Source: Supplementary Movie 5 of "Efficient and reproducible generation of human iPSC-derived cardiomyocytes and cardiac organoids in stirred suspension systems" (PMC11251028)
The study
The authors let human induced pluripotent stem cells aggregate into embryoid bodies in a stirred bioreactor, steer them towards cardiomyocytes with small molecules (Wnt activator CHIR99021 for 24 h from day 0, a 24 h gap, then Wnt inhibitor IWR-1 for 48 h), and compare the resulting cells with those made in adherent monolayers.

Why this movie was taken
It is part of following the course of differentiation in the bioreactor. It shows an embryoid body at differentiation day 5, one day after the Wnt inhibitor was removed. There is a single greyscale panel, apparently transmitted light, with no fluorescent marker described. The iPSC line is not stated for this movie. Scale bar 250 µm (black bar at the bottom). No clock is printed, and the frame interval and total duration are not given.

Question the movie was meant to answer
Is there any contractile activity in the embryoid body at this stage, and if so, where and with what pattern?

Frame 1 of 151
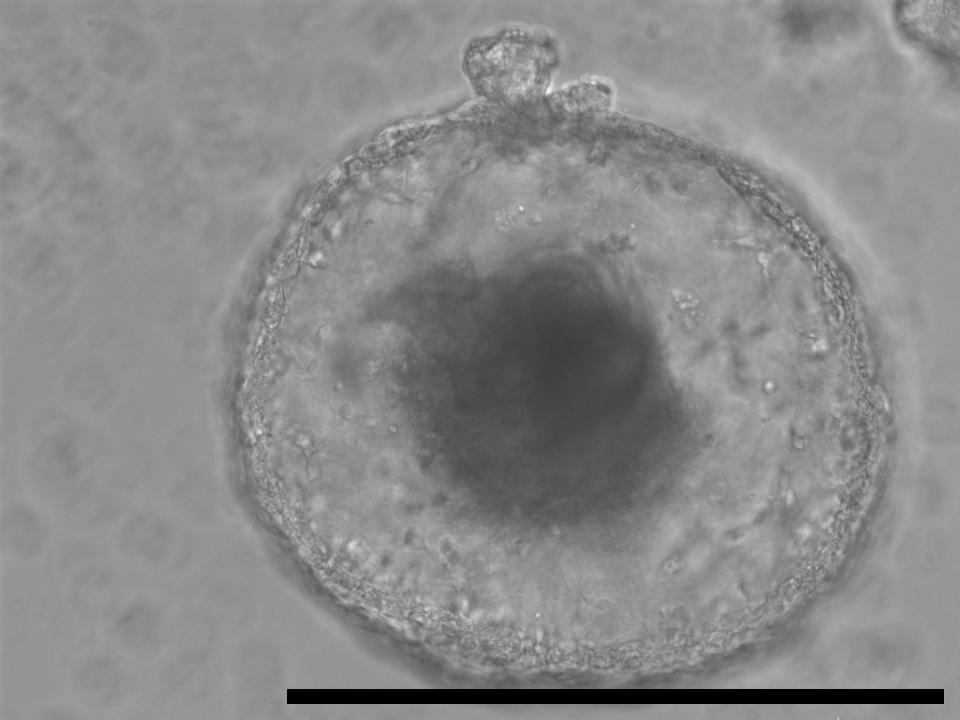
This embryoid body is a free-floating ball of differentiating human iPSC progeny, about 240 µm across. It has a thin, cell-dense rim around a paler interior with scattered cells and strands, a dense mass that blocks light near the middle, and two small buds at one pole. The pale zone is probably a fluid- or matrix-filled cavity crossed by loose cells, and the dense mass a compact core or a thick patch of wall seen face-on; transmitted light alone cannot separate these or identify cell types.

CHIR99021 stabilises β-catenin and pushes pluripotent cells into mesoderm; IWR-1 then stabilises Axin, lowering Wnt signalling so that mesoderm can turn cardiac. One day after IWR-1 removal, many cells would be expected to be cardiac progenitors, with the first ones assembling sarcomeres and calcium-handling machinery. In early cardiomyocytes generally, spontaneous depolarisation and calcium release drive actomyosin shortening, and gap junctions spread the beat to neighbours.

The movie asks whether any cells here have reached that point, and whether they twitch in an isolated patch or pull the whole wall together. A single frame cannot show beating: the smooth, rounded outline gives only a reference shape against which rhythmic, local displacement can be judged.

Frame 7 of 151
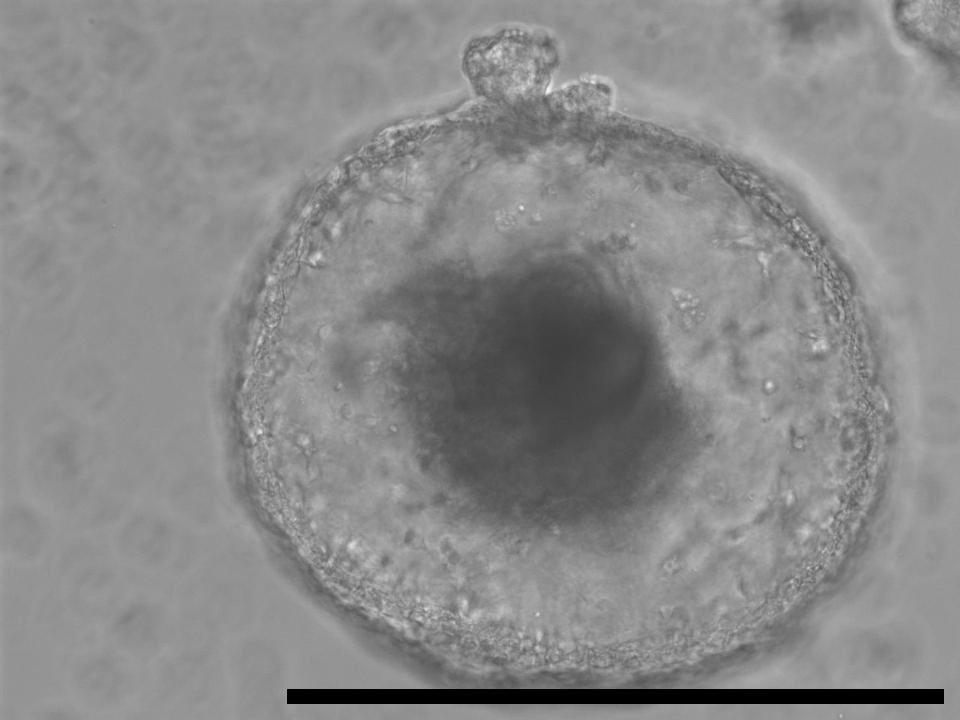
The embryoid body is contracting: a small twitch begins near frame 5 and is at its height at frame 7. The rim on the flank beside the loose cell clump slides away from the bud pole, while the clump and the bud-facing shoulder of the dense mass move toward it. The buds swing sideways toward the opposite flank, whose rim is drawn inward. Each part moves only about 0.1–0.3 µm, so the twitch is easily missed by eye, but neighbouring parts move in different directions, which sway of a rigid ball cannot produce.

Early cardiomyocytes are probably shortening in the wall, after depolarisation and calcium entry or release engage their sarcomeres, and pulling the rest along. The timing is early but plausible: in a similar stirred culture, troponin T and MYH6 transcripts rose from day 5 and embryoid bodies contracted from days 6–7 (PMC4264033). Calcium and sarcomeres are not imaged here, so the cell type is inferred. One twitch is not a rhythm.

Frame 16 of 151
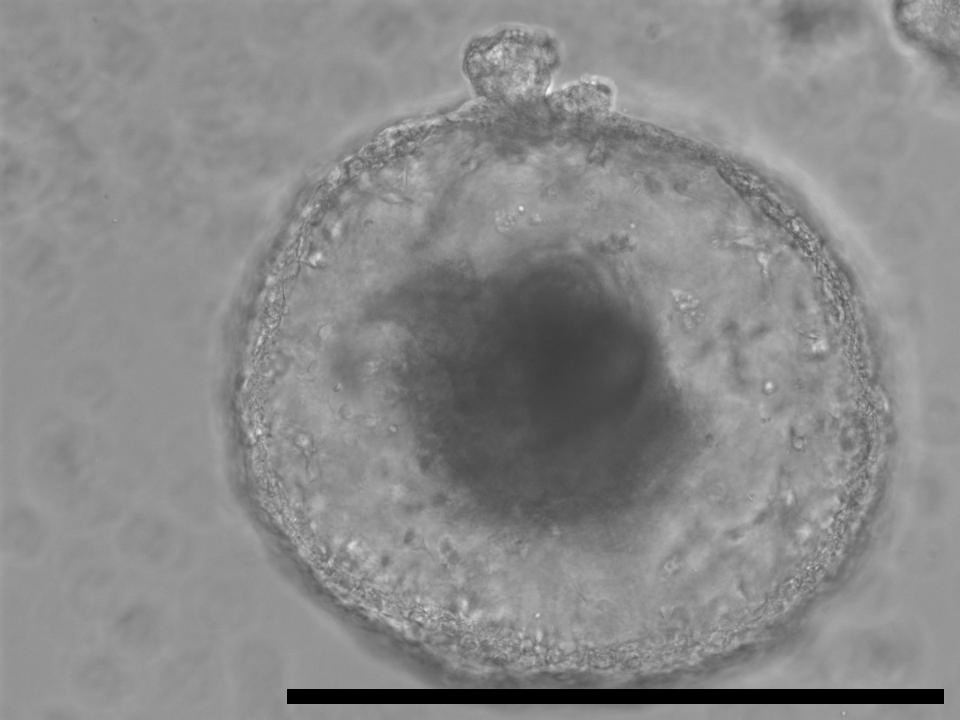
The embryoid body relaxes and then rests. The opposed movements of rim, cell clump, dense mass and buds have mostly unwound by frame 10, and the tissue eases back to its earlier shape over the next frame or two. Early cardiomyocytes are probably clearing calcium and releasing crossbridges, while stretched cells and matrix spring back. The return to the starting shape marks the event at frames 5–8 as a reversible twitch, not slow cell rearrangement.

No part of the body deforms again up to frame 16. At frame 16 the rim, buds and dense mass all shift by about 0.15 µm in the same direction. A shared shift of this kind is sway or image jitter, not contraction, because no cell moves relative to its neighbours. Contractile cells, if they pace themselves, are now between depolarisations.

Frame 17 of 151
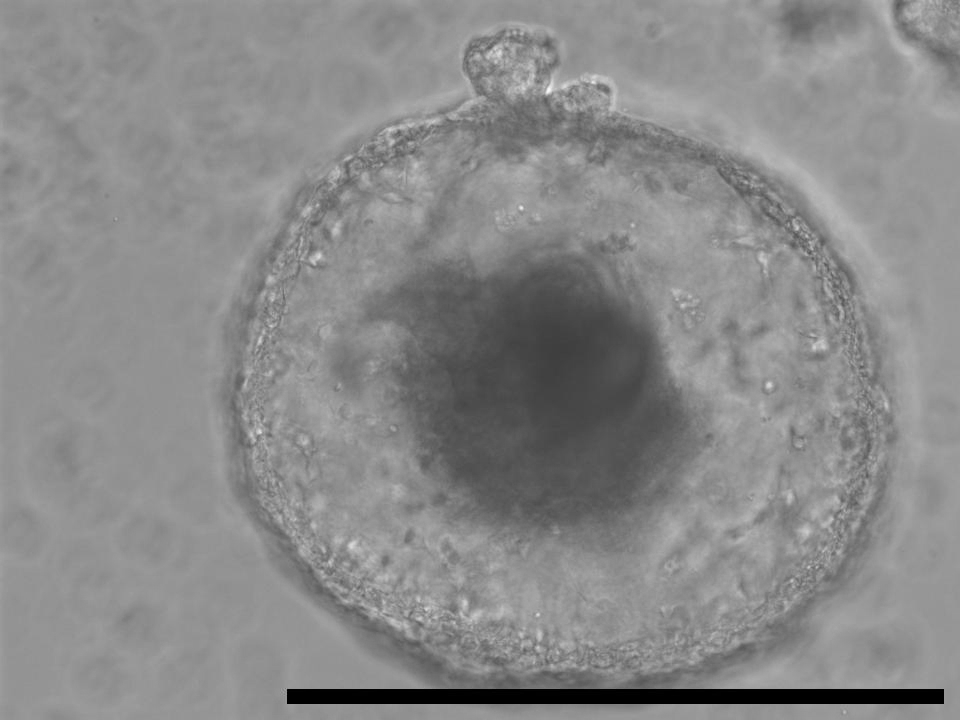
The embryoid body stays at rest. The dense mass, the cell clump beside it, the rim and both buds keep their positions relative to one another between frames 16 and 17, apart from a small shift that all of them share. Contractile cells would pull on some neighbours and not others, so this step carries no sign of shortening.

After the single twitch around frame 7, the cells that contracted are probably repolarised, with cytosolic calcium low and few crossbridges attached. How long this rest lasts will show whether that twitch was isolated or part of a rhythm.

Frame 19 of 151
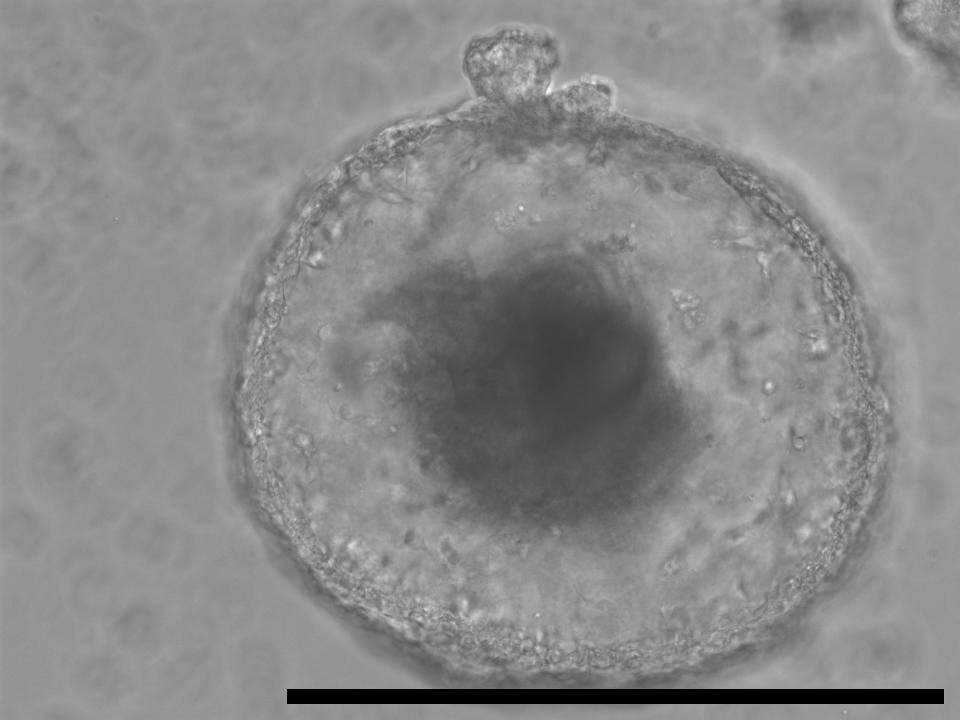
The embryoid body remains at rest over these two frame steps. The bud-facing shoulder of the dense mass looks slightly different only because the whole body moves by a fraction of a micrometre. Once that shared shift is allowed for, the shoulder, the neighbouring clump, the rim and the buds are unchanged.

A local twitch of the dense mass is therefore not supported here. The contractile cells inferred from the event near frame 7 are probably in the quiet phase between spontaneous depolarisations.

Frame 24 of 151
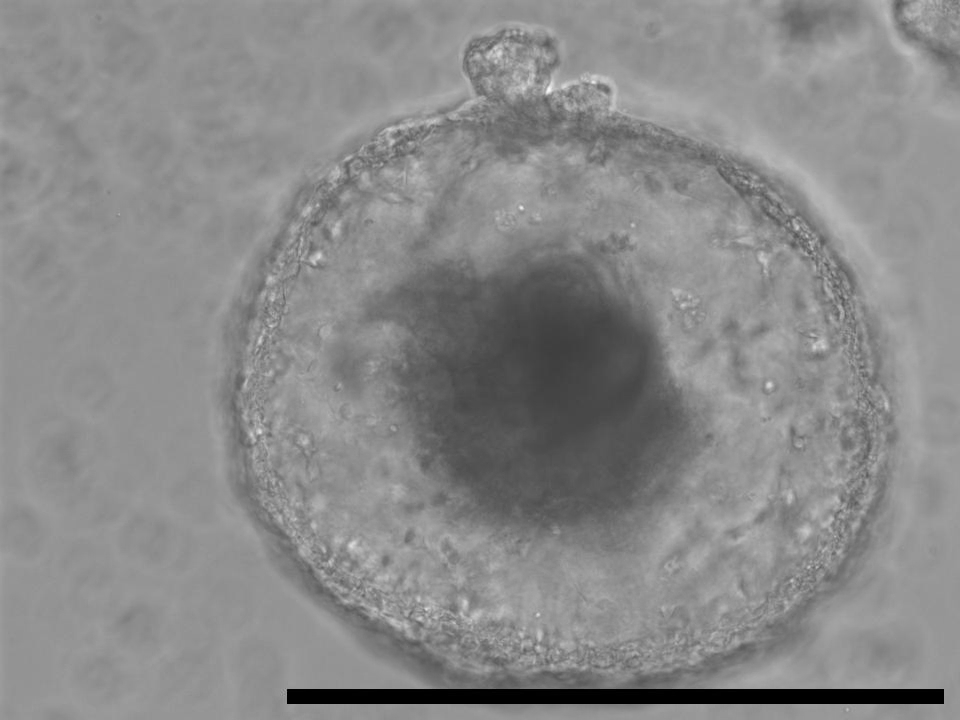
The embryoid body is still resting, with no new twitch up to frame 24. The whole body sways or jitters by about 0.1–0.2 µm from frame to frame, most obviously near frames 23–24, but the rim, dense mass, cell clump and buds move together. No patch draws in toward another or recoils, so these shifts are not contraction and there is no settling of the dense mass to explain.

The quiet phase is now much longer than the twitch itself, which lasted about five frames. In early cardiomyocytes generally, this would be the time when pacemaker currents and calcium cycling slowly bring the membrane back toward threshold. Whether that happens here needs a second twitch.

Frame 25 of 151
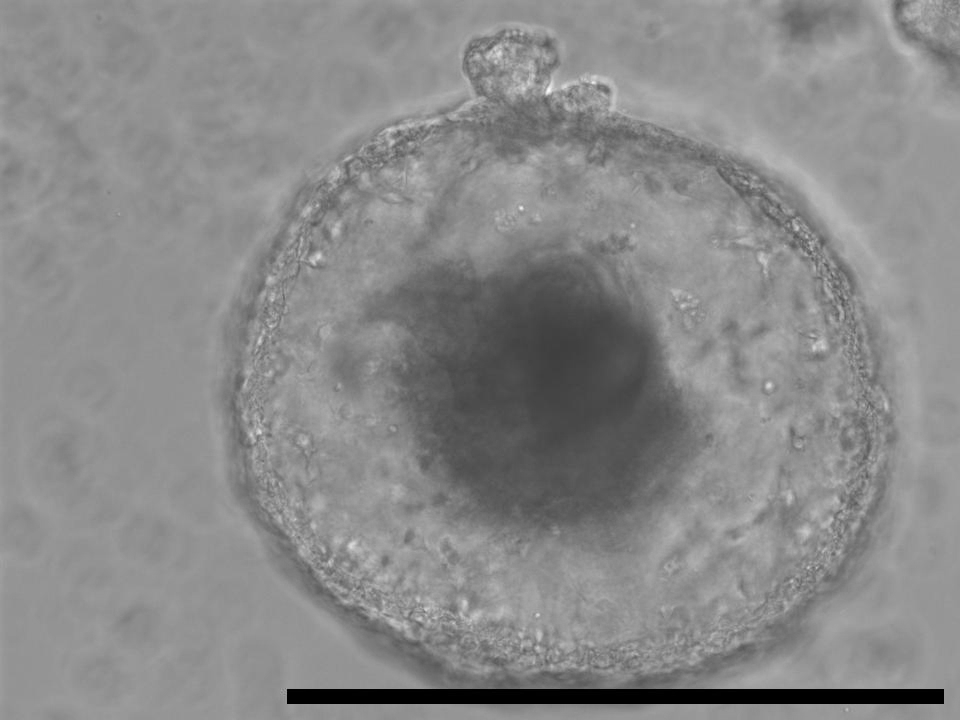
The embryoid body does not begin a twitch here. Between frames 24 and 25 the whole body shifts by just under 0.2 µm, and the rim, buds, cell clump and dense mass all go with it. With that shared movement discounted, the bud-facing shoulder and its streaks keep the same shape.

The contractile cells are probably still at rest, with calcium low. The only deformation of the tissue so far remains the twitch around frame 7, so there is as yet no evidence of a rhythm.

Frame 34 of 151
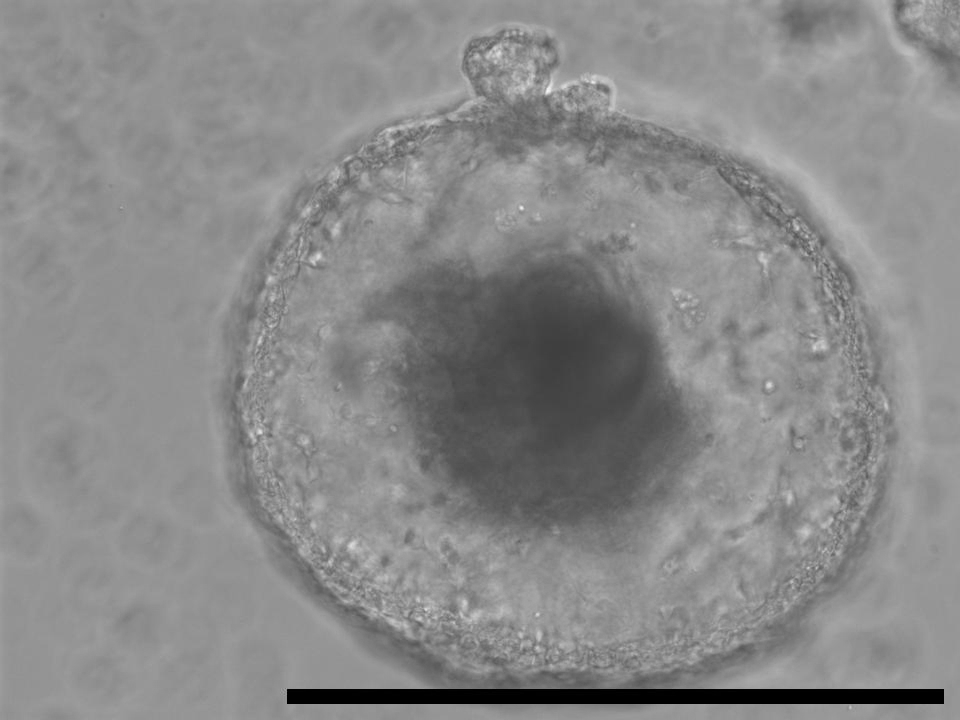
The embryoid body twitches a second time. After resting through frame 33, it is near peak contraction at frame 34, with the same pattern as at frame 7. The rim beside the cell clump moves away from the bud pole, the clump and the bud-facing side of the dense mass move toward that pole, the buds swing toward the opposite flank, and that flank's rim is drawn inward. The rim and buds therefore take part, and the dense mass is not the sole site of movement. The jump looks abrupt partly because images repeat here, leaving no separate picture of the rise.

Repetition of the same pattern with the same size suggests that the same early cardiomyocytes were recruited again, probably by spontaneous depolarisation spreading through gap junctions. The gap is about 28 frames, but one interval is not a rhythm. A second cell aggregate, cut off at the field edge, also moves now, so a shared disturbance needs ruling out by later timing.

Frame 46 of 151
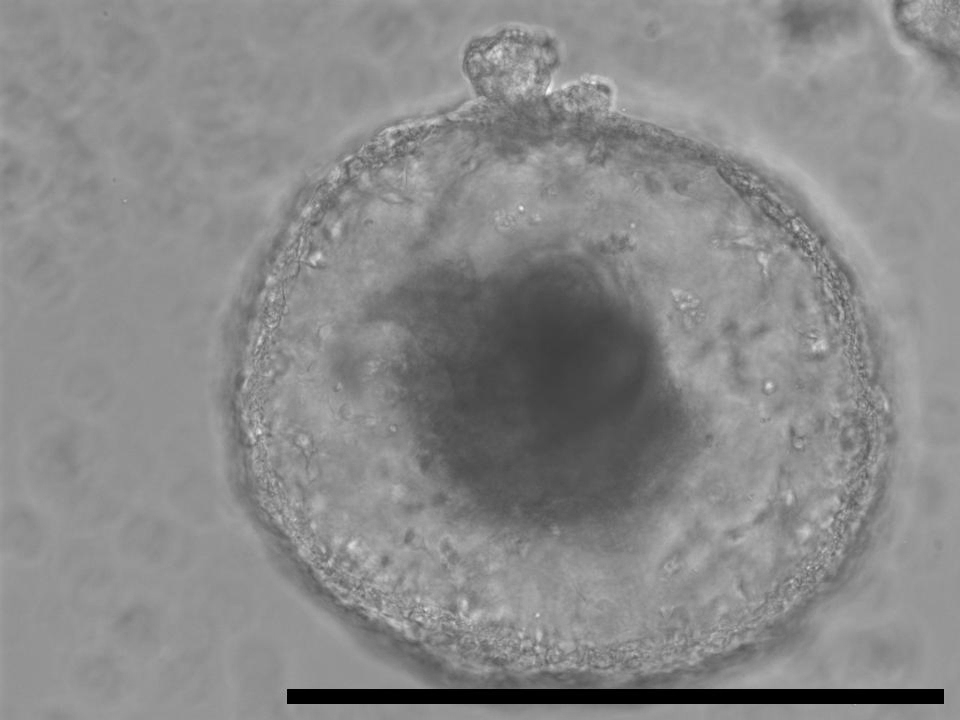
The embryoid body relaxes quickly and then rests. The contracted shape persists at frame 35, but by frame 36 the rim, cell clump and buds have largely returned, and by about frame 38 the resting shape is restored. The tissue then stays still to frame 46, although repeated images in this stretch, including frames 42–45, leave fewer independent looks.

Early cardiomyocytes are probably pumping calcium back into stores and out of the cell, so crossbridges detach and the stretched wall recoils. The recoil brings the buds and both flanks back together, which fits one coordinated release across the embryoid body better than relaxation of a small patch. Elastic recoil of passive cells and matrix must contribute too, and transmitted light cannot show how much of the moving tissue is itself contractile.

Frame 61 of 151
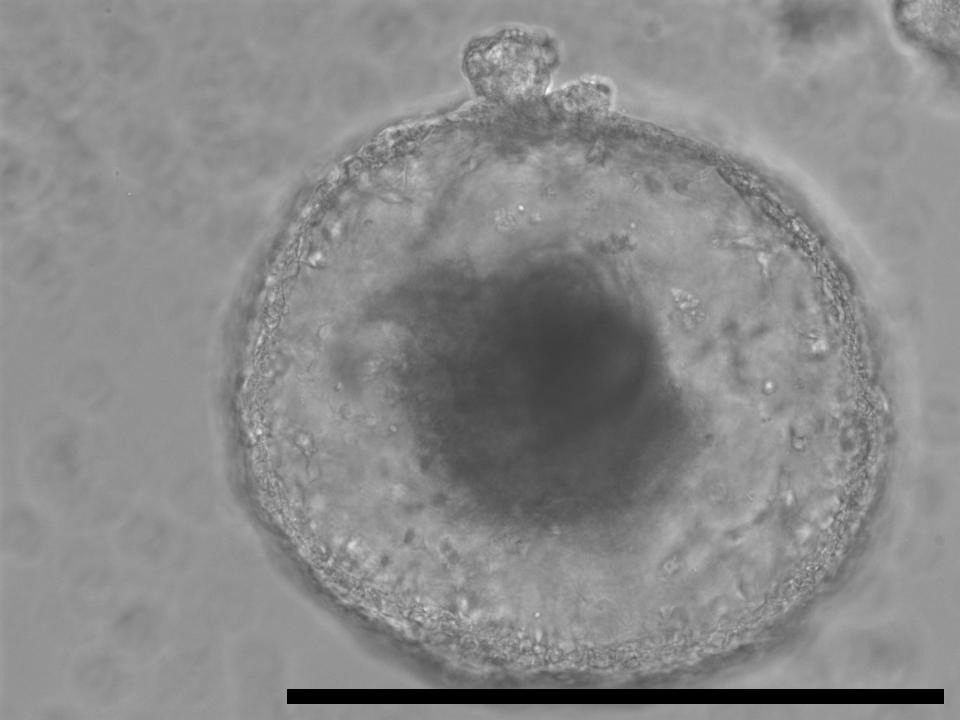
The embryoid body starts a third twitch after a long rest. The tissue keeps its shape to frame 59, begins to deform at frame 60 and is near its peak at frame 61. The pattern repeats: the rim beside the cell clump slides away from the bud pole, the clump and dense mass shift toward it, and the buds swing toward the opposite flank. Relative displacement between clump and rim is about 0.3 µm, as in the two earlier twitches.

The second interval, about 27 frames, closely matches the first, so the tissue now looks rhythmic. A group of early cardiomyocytes is probably acting as pacemaker, its membrane drifting to threshold at a steady rate, with gap junctions recruiting the same followers each time. In mouse embryos, asynchronous calcium oscillations in single cells come before the coordinated transients that accompany beating (PMC5059139). The repeatable, body-wide pattern here resembles the later, coordinated state, though calcium is not imaged.

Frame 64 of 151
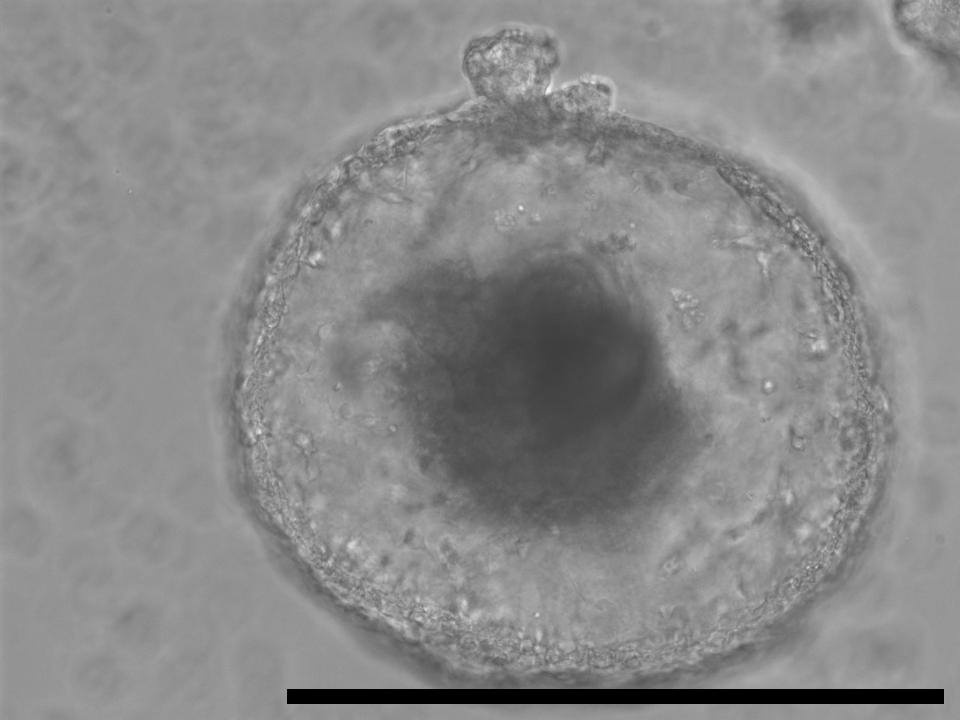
The embryoid body passes from peak contraction into relaxation. At frame 62 the rim and the interior are still displaced in opposite directions, about as far as at frame 61. By frame 64 most of this relative movement has unwound, but the interior and parts of both flanks remain shifted together toward the flank opposite the cell clump. The quick loss of the opposed movement and slower return of the whole body give the twitch a fast and a slow phase.

The fast phase probably reflects falling calcium and crossbridge release in the contracting cells. The slow phase could be late relaxation in other cells, since immature cardiomyocytes generally clear calcium slowly, or viscous return of the body through the medium and matrix. The amplitude matches the earlier twitches, so there is no sign of partial or weak recruitment.

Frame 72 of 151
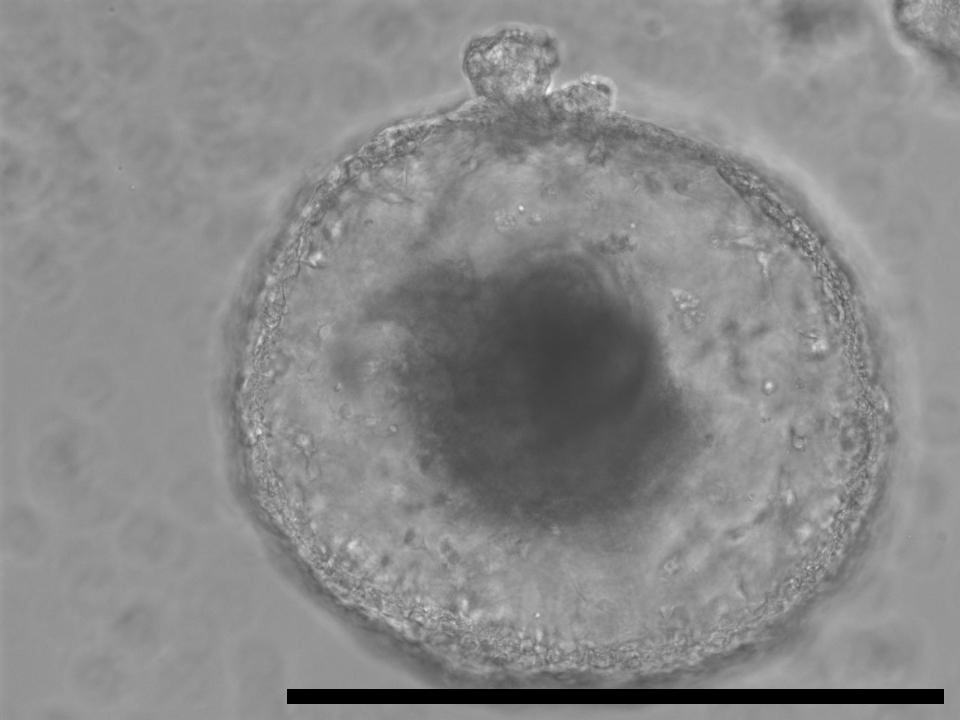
The embryoid body finishes relaxing and returns to rest. The remaining shift toward the flank opposite the cell clump fades over frames 65–67, and from about frame 68 the rim, clump, dense mass and buds hold their resting positions. The active part of each cycle therefore takes roughly a quarter to a third of the interval between twitches.

The contracting cells are probably repolarised, with most crossbridges detached, and their pacemaker currents are slowly building toward the next depolarisation. A long rest between short twitches is what a slow spontaneous rhythm would look like; tissue moved at random by medium currents would not keep returning to one shape.

